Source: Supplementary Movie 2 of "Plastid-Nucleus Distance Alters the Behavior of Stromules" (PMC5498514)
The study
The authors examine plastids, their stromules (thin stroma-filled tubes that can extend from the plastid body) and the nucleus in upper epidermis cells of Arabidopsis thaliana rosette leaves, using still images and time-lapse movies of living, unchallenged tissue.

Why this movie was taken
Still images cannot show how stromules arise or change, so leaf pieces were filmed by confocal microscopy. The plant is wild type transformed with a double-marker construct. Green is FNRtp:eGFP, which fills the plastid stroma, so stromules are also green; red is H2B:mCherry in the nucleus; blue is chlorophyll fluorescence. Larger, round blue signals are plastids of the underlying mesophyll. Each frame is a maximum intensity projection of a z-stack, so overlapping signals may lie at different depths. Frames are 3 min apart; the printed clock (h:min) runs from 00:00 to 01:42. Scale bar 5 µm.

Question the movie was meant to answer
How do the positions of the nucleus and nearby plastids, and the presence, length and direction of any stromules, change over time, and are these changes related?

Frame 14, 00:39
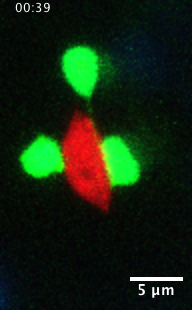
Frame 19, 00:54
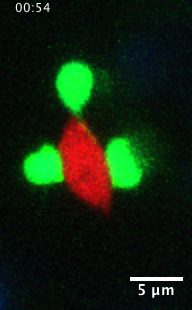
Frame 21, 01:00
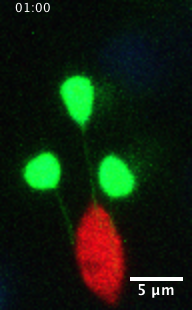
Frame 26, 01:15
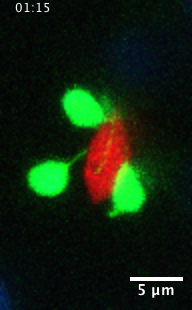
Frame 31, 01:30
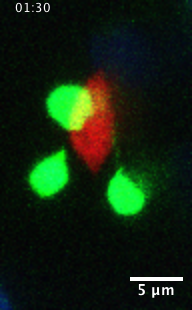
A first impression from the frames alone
One plastid's stromule shortens, collapses and re-forms in the opposite direction as the nucleus passes back. Frames: the left tube points along the escape at 01:00, thickens at 01:03, is a broad corner at 01:06-01:09, points the other way at 01:12 and is a thin tube again by 01:15. The plastid body moves little. This is close to an internal control, because the same organelle pair reverses tube direction when nuclear direction reverses. Inference: one nuclear attachment persists through the reversal. Independent active growth would have to change direction in step with the nucleus.

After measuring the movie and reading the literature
Plastid tube flips direction following returning nucleus
As a leaf-cell nucleus drifts away and then comes back past a nearly stationary plastid, the plastid's thin tube shortens into the body and comes out facing the other way, its end staying near one place on the nucleus for about 18 minutes before slipping; the source paper already says tube tips are anchored at the nucleus, and only this one of three tubes kept its place.

The decisive tests, fast 3D imaging with an envelope marker or moving the nucleus at will, cannot be run here, and the test that can be run supports a fixed hold in only 1 of 3 tubes on this nucleus.

The observation itself is real, once, on one plastid. In Movie 2 the nucleus falls away, pulling tubes behind it, and is returning by 01:03. The left plastid moves 1.4 µm while the nucleus passes 11.6 µm. Its tube points down-right at -56° at 01:03, is a corner at 01:06-01:09, points up-right at +31° at 01:12, and is a free thin tube at +35° by 01:15. At 01:03 it brightens rather than thickens.

Does its end stay on one part of the nucleus? From 00:57 to 01:15 the tip keeps its position along the nuclear long axis within 0.84 µm (SD 0.32). A tube taking the shortest way would have swept 6.5 µm, and one aiming along the line to the nuclear centre 4.1 µm. A rule of aiming near nuclear mid-length fits nearly as well and is not excluded. So persistence through the turn is favoured for this tube, by inference; whether envelope, actin or ER holds it is untested.

Much goes against a lasting or general anchor. After 01:15 the tip stands still while the nucleus moves 1.7 µm, and by 01:24 the beak stops short of the nucleus; the upper plastid may hide part of this. The right tube's tip slides 2.9 µm along the nucleus and ends 1.6 µm beyond it, facing away, while a faint tube appears on the other side, close to what the first reader said would refute the claim. The top tip slides 3.7 µm. Replacement is therefore a live rival on the left, where only a corner exists for three frames.

Movie 3 shows a similar swing by eye, but its nucleus is cut off by the frame, so the test fails there. Movie 1 gives no reversal and shows tails facing away.

The source paper already has the main point: text, Movie 2 legend and Fig 8A,D describe anchored tips, shortening, and re-extension toward a nucleus passing beyond the plastids, and Fig 7C counts 8.2% of tubes facing away. Related anchoring and snapping are in PMC5815851 and PMC10726010. What is left is one measurement and the unequal fate of three tubes. Low novelty.

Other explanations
1) Tube fully taken back, then a second tube or contact on the upper side: about 0.3. For: 3 min gaps, corner only in f23-25, and the right plastid of the same nucleus does something like this (old tube shrinks below f24-26, faint new one above f27-28; its presence at f26 is inconclusive). Against: left tip latitude unchanged within 0.84 µm across the turn.
2) No fixed site; the tube takes the shortest or centre-directed way to the nucleus: about 0.1. Against: rms miss 1.47 µm for the centre line, misses up to 3.3 µm for the nearest point. A rule 'aim near nuclear mid-length' gives rms miss 0.96 µm and cannot be excluded for the left tube; it fails for the right (3.33 µm).
3) Projection or contact with the upper plastid produces the re-formed tube: about 0.05 for the flip (f25-26 are in the open); a live concern for f27-28.
4) Drift, splice: excluded for the flip.
Actin/ER versus envelope as the holder cannot be told apart here and is included in the best explanation.

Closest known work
PMC5498514 (source, opened): same movie, event and anchored-tip explanation. Left as new: only the nuclear-coordinate measurement and the unequal behaviour of the three tubes.
PMC5815851 (opened, passages): stromules connected for ~18 min to actin at the nucleus in N. benthamiana, then retraction brings the chloroplast to the nucleus; retraction and re-extension along microtubules. Differs: immune setting, plastid moves.
PMC10726010 (opened, passages): stromules pulled out and retracting when plastid-ER contact breaks; no nuclear reversal.
PMC7209948 (opened, passages): review, repeats tip anchoring at the nucleus and actin tethering.
PMC13524073 (opened, passages): cites the source, no nuclear reversal in those passages.
PMC4911103 (not opened, abstract opening only): chloroplast and nucleus movements share actin dependence.

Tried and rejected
Automatic tip finder failed at f21 (faint) and f28 (merged with the upper plastid); hand-read tips used instead. Nearest-point and centre-line rules rejected for the left tube; 'mid-length' rule not rejected. Fixed-site rule rejected for the right and top tubes. Line-profile search for the right upper tube is inconclusive at f26 and weak at f27. Plastid rolling versus base sliding: bodies saturated and chlorophyll without trackable texture by eye, not testable. Nuclear-frame test in Movie 3 not runnable, nucleus cut by the frame edge. Movie 1 too coarse and without reversal.

